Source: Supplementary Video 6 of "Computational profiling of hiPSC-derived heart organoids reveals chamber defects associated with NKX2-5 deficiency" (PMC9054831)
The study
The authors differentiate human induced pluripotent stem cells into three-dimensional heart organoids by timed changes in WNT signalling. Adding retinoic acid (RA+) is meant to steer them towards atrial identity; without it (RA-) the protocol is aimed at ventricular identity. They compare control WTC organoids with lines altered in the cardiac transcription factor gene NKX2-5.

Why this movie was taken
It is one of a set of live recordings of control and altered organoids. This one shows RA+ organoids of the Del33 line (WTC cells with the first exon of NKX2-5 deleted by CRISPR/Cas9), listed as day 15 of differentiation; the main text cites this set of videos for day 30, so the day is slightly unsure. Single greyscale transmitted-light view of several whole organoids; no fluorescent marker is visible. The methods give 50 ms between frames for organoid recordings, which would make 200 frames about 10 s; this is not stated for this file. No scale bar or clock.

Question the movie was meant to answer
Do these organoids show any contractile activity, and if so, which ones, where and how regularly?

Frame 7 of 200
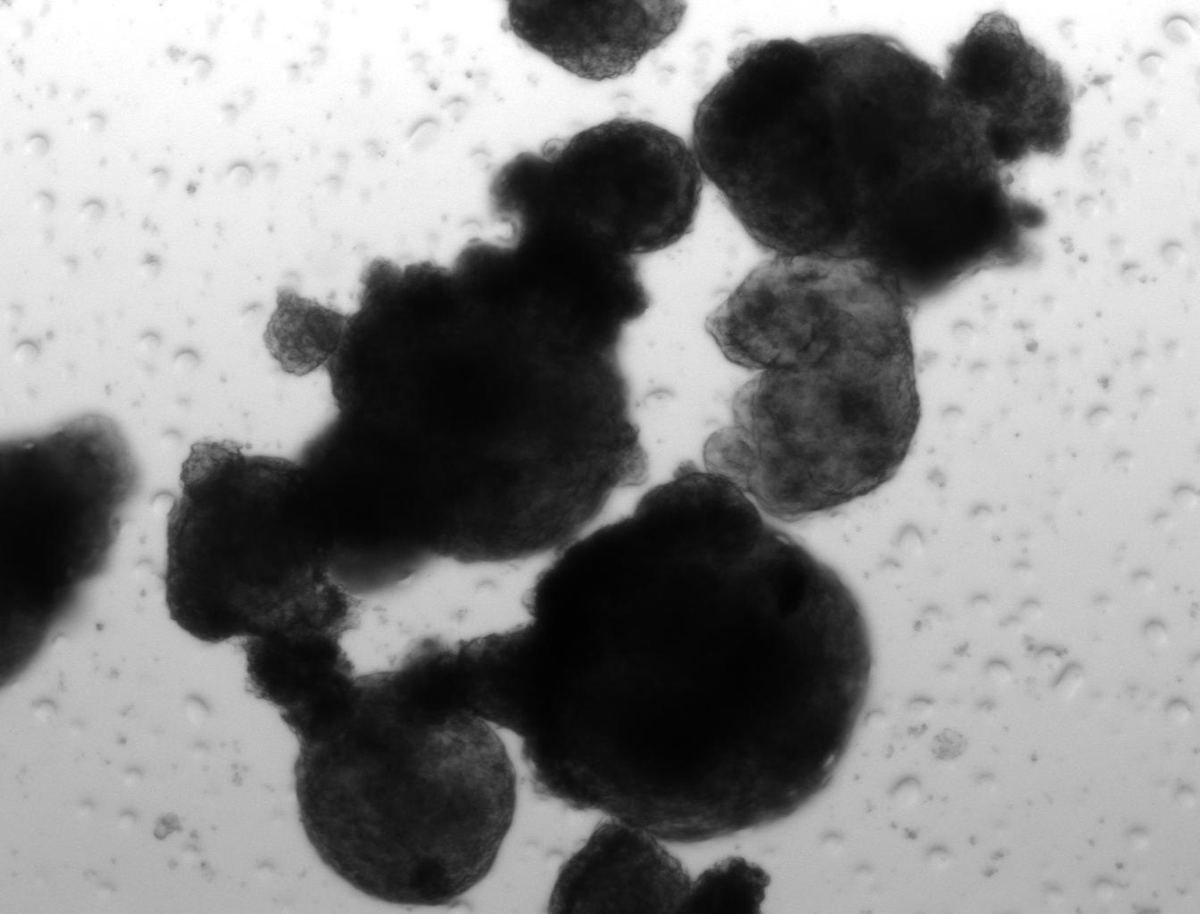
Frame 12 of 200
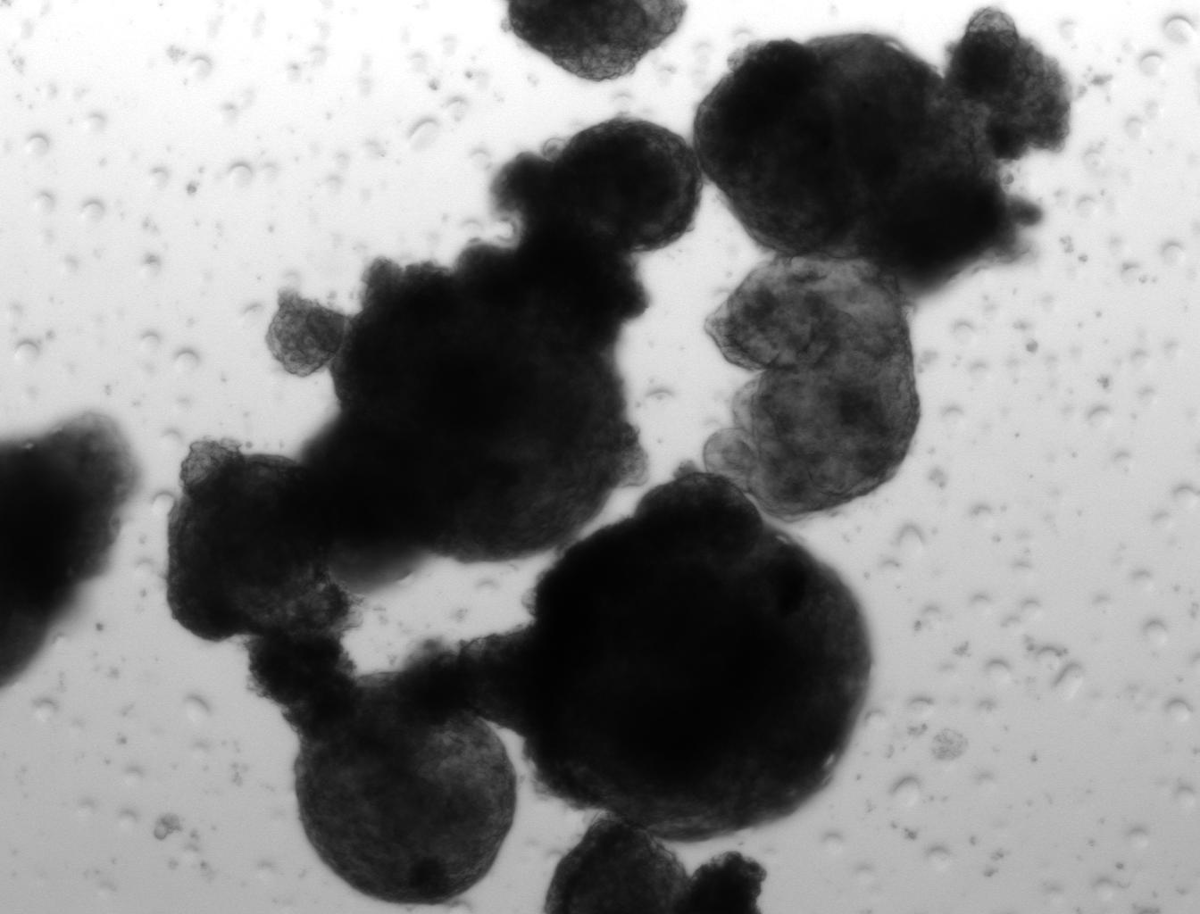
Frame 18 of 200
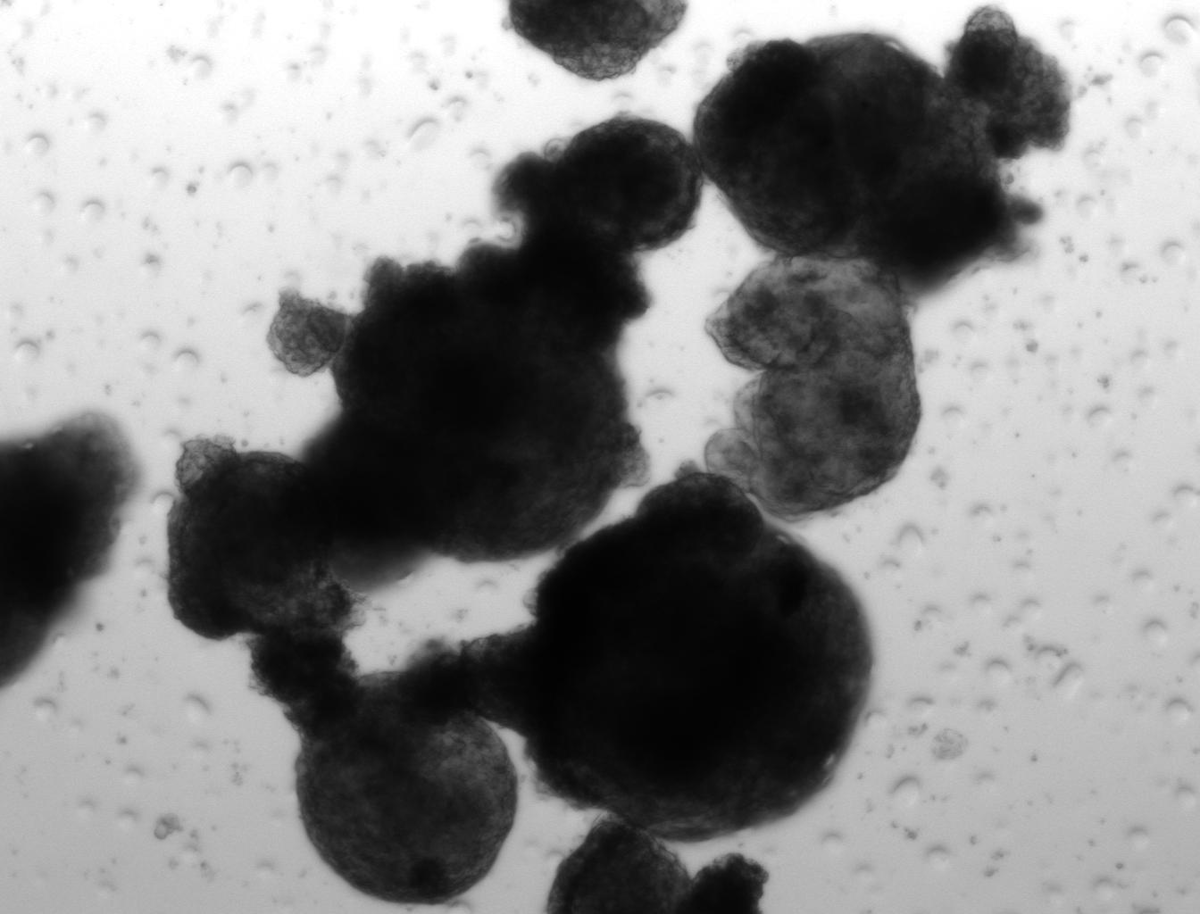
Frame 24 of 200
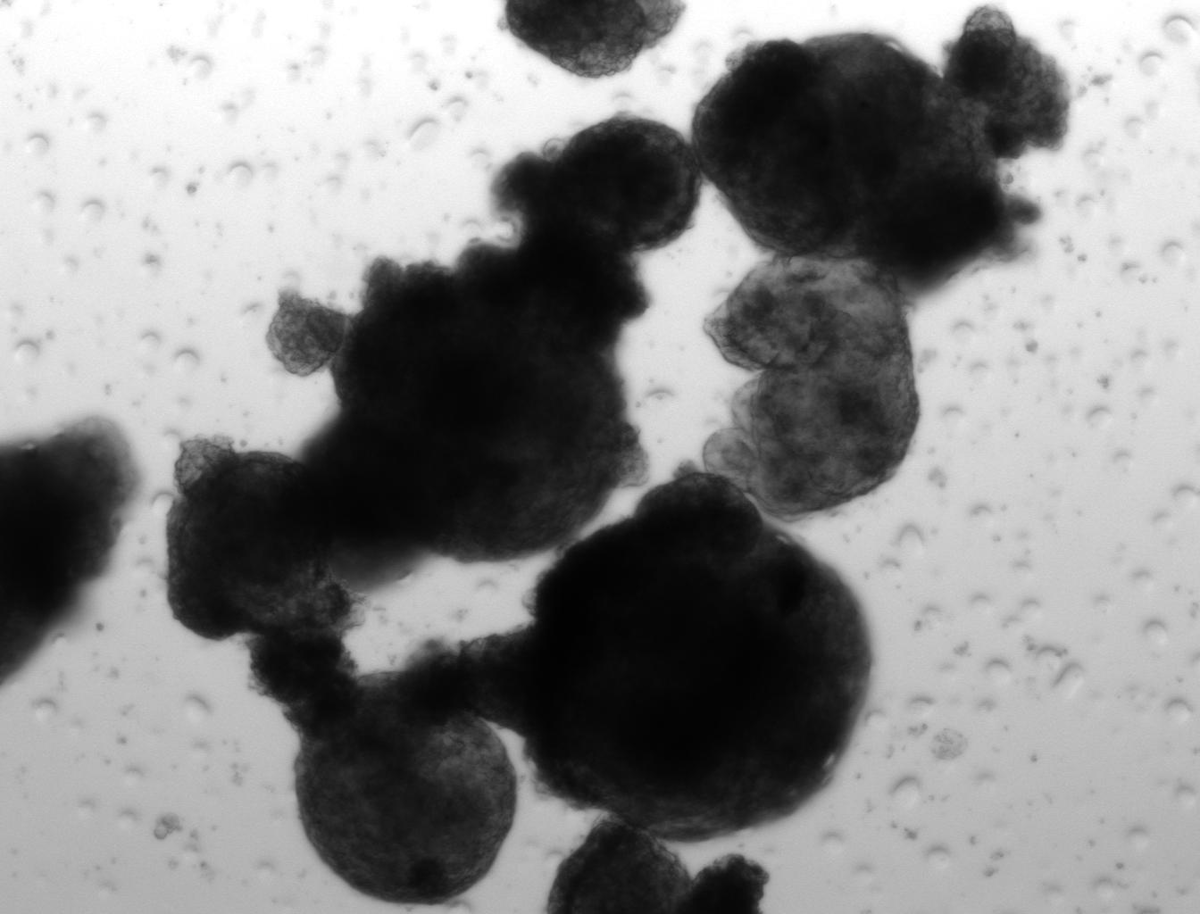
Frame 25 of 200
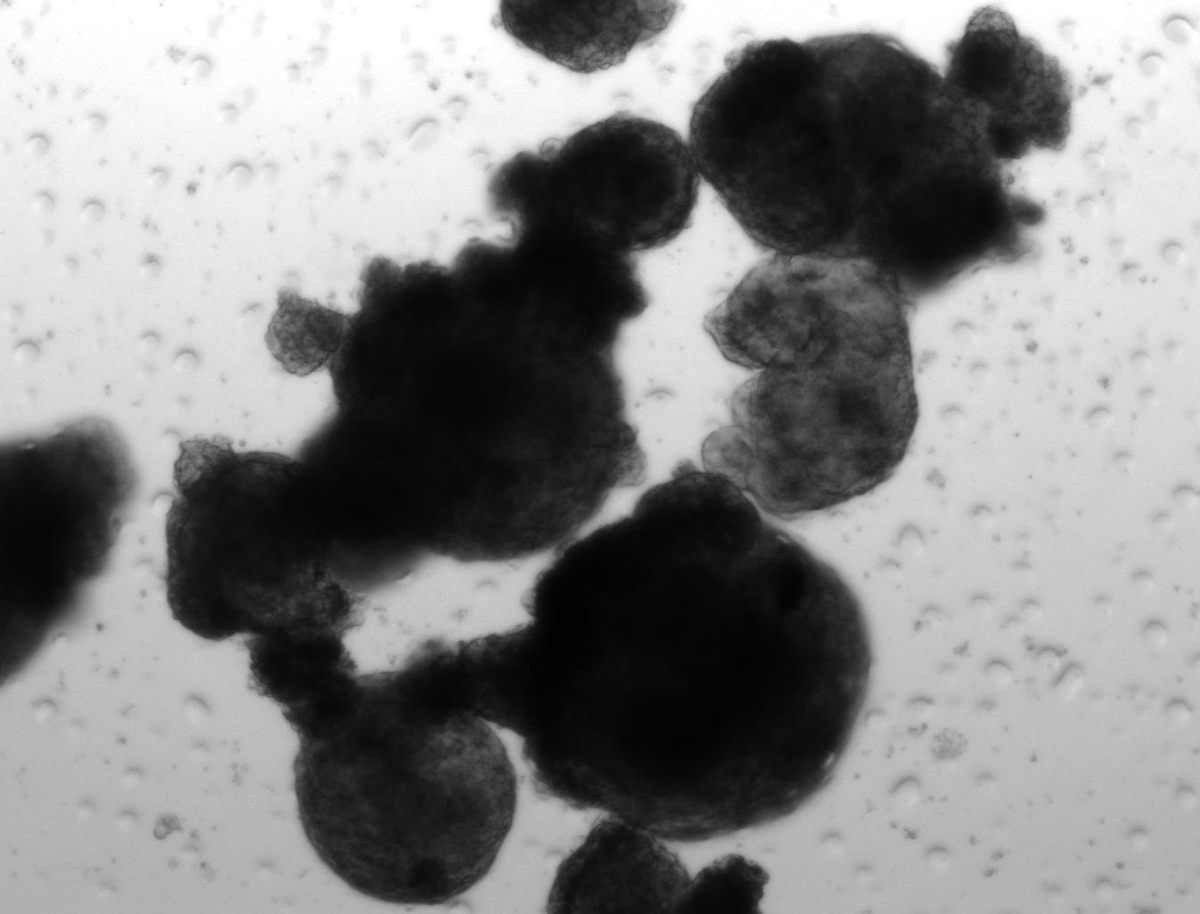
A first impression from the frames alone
End lobe contracts with exactly every other beat of the mass it is fused to. Seen: the main mass beats near frames 4, 26, 47, 69, 90, 111, 133, 155, 176 and 198. The lobe contracts only near 4, 47, 92, 134 and 176, and the four skipped beats that fall between its contractions were all clear omissions. The offset stays within about 0 to 2 frames over five coincidences. Established: 2:1 conduction arises where coupling is weak or recovery slow. Inference: a 2:1 junction is the simplest reading, but two independent pacemakers with nearly a twofold period ratio could stay aligned for 10 s by chance.

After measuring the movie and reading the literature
Heart organoid lobe contracts every second beat
In one fused clump of lab-grown heart tissue, one end contracted five times while the piece it is joined to beat ten times, always near every second beat, but its timing wandered enough that this may be loose coupling or a near coincidence rather than a blocked signal.

What cannot be tested comes first: there is no pacing, cut junction, electrical signal or matched control here, and the one timing test of conduction available, a constant delay, came out against it. What follows concerns one lobe of one clump in one movie.

The clump in the centre-left of this Del33 RA+ recording is several rounded pieces fused together. The first reader said that its lower-left end lobe contracts with every second beat of the main body. In the pixels that is correct. I measured shortening within each piece, so that towing by neighbours largely cancels. The main body shortens ten times, every 21.55 frames, with interval scatter of 0.26 frame. The lobe shortens across its own width five times, near frames 4, 47, 91, 134 and 175, each near an odd-numbered main-body beat; at all five even beats it does not shorten, though the last lies only two frames before the end. Motion maps agree. The period ratio is 1.994. Static background and unrelated neighbouring rhythms exclude a frame or stage artefact.

"Exactly" and "block" go too far. A conducted beat should follow its driver at a near-constant delay. Here the delay is +0.5, +0.3, +2.0, +1.2 and -0.2 frames, while six lobe and bridge sites agree within about 0.2 frame. Lobe intervals scatter five times more than the main body's, the lag falls over the last three contractions, and the lobe has relaxed before the beat it ignores. The ring lobe at the opposite end of the same mass beats every 24.1 frames and slides freely through the main rhythm. On the other side, a free-running lobe would align this well at near-zero lag in only 0.7% of simulations, roughly 4% after allowing for other pairs (inference), though 15% reach the same phase concentration if its period already lay at 41-45 frames. I favour loose coupling of some kind (57%: entrainment 35%, block 22%), with chance at 38%.

The pattern appears in 0 of 5 other videos; adjoining lobes in Video 5 keep unrelated rhythms. With no matched control, NKX2-5 loss cannot be blamed. The paper reports only beating rates, and these disagree with 50 ms per frame, so I give frames.

Asynchronous contraction with low connexin 43 is already known in NKX2-5-null human cardiomyocyte sheets (PMC5893543), and entrainment of human cardiomyocyte spheroids is known (PMC12900431). This is a single new case of a known kind; a recording several times longer would separate locking from drift.

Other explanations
1. Independent pacemakers near 2:1 by chance, about 38%. FOR: lag drift; ring lobe at the other end beats every 24.1 frames and slides through the 21.55-frame rhythm; neighbours run at about 34, 30 and 23 frames. AGAINST: 0.7-4% chance match, unless the period was already near 43 (then 15-21%).
2. Strict 2:1 conduction block, about 22% (part of the 57%). FOR: 5/5 alternation with complete omissions. AGAINST: variable, once negative lag; a differing excitation-to-motion delay between pieces could explain a negative sign but not the wander.
3. Mechanical alternans or towing by the main mass, about 3%. AGAINST: no consistent odd/even difference in main-mass shortening; lobe shortens across its own width; passive motion on even beats is in the opposite direction.
4. Frame, focus or stage artefact, about 2%. AGAINST: static background and simultaneous unrelated rhythms.
Mechanical versus electrical entrainment cannot be separated here.

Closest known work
PMC9054831 (source; opened): same movie; whole-organoid rates only.
PMC5893543 (opened), nearest biology: NKX2-5-null hESC-derived cardiomyocyte sheets contract asynchronously, with reduced and mislocalised GJA1; HEY2 partly rescues. Same: regions of NKX2-5-deficient tissue out of step. Differs: monolayers; no 2:1 ratio in the passages read.
PMC12900431 (opened), nearest rhythm: human iPSC cardiomyocyte spheroids driven through an attached light-responsive spheroid show N:M entrainment; 2:1 locking in its patient/parasystole model. Differs: imposed drive, not two spontaneously beating fused pieces.
PMC3123623 (abstract only): cardiomyocyte networks joined by fibroblasts synchronise with slowed propagation.
Left as new: one spontaneous near-2:1 example in a fused NKX2-5-deleted atrial-protocol organoid; no new principle.

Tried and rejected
Raw displacement onsets include towing by neighbours; replaced by distances within each piece. Constant lag as evidence of conduction: failed, the wander exceeds error. Regression of change in lag on lag (slope -1.2) looks like resetting, but n=4 and biased negative: not used. Effect of lobe beats on main-mass intervals: about 0.3 frame, too small to use. Genotype cause: no control. Side note, not pursued: the upper-right organoid has intervals switching between about 22.3 and 25.5 frames.

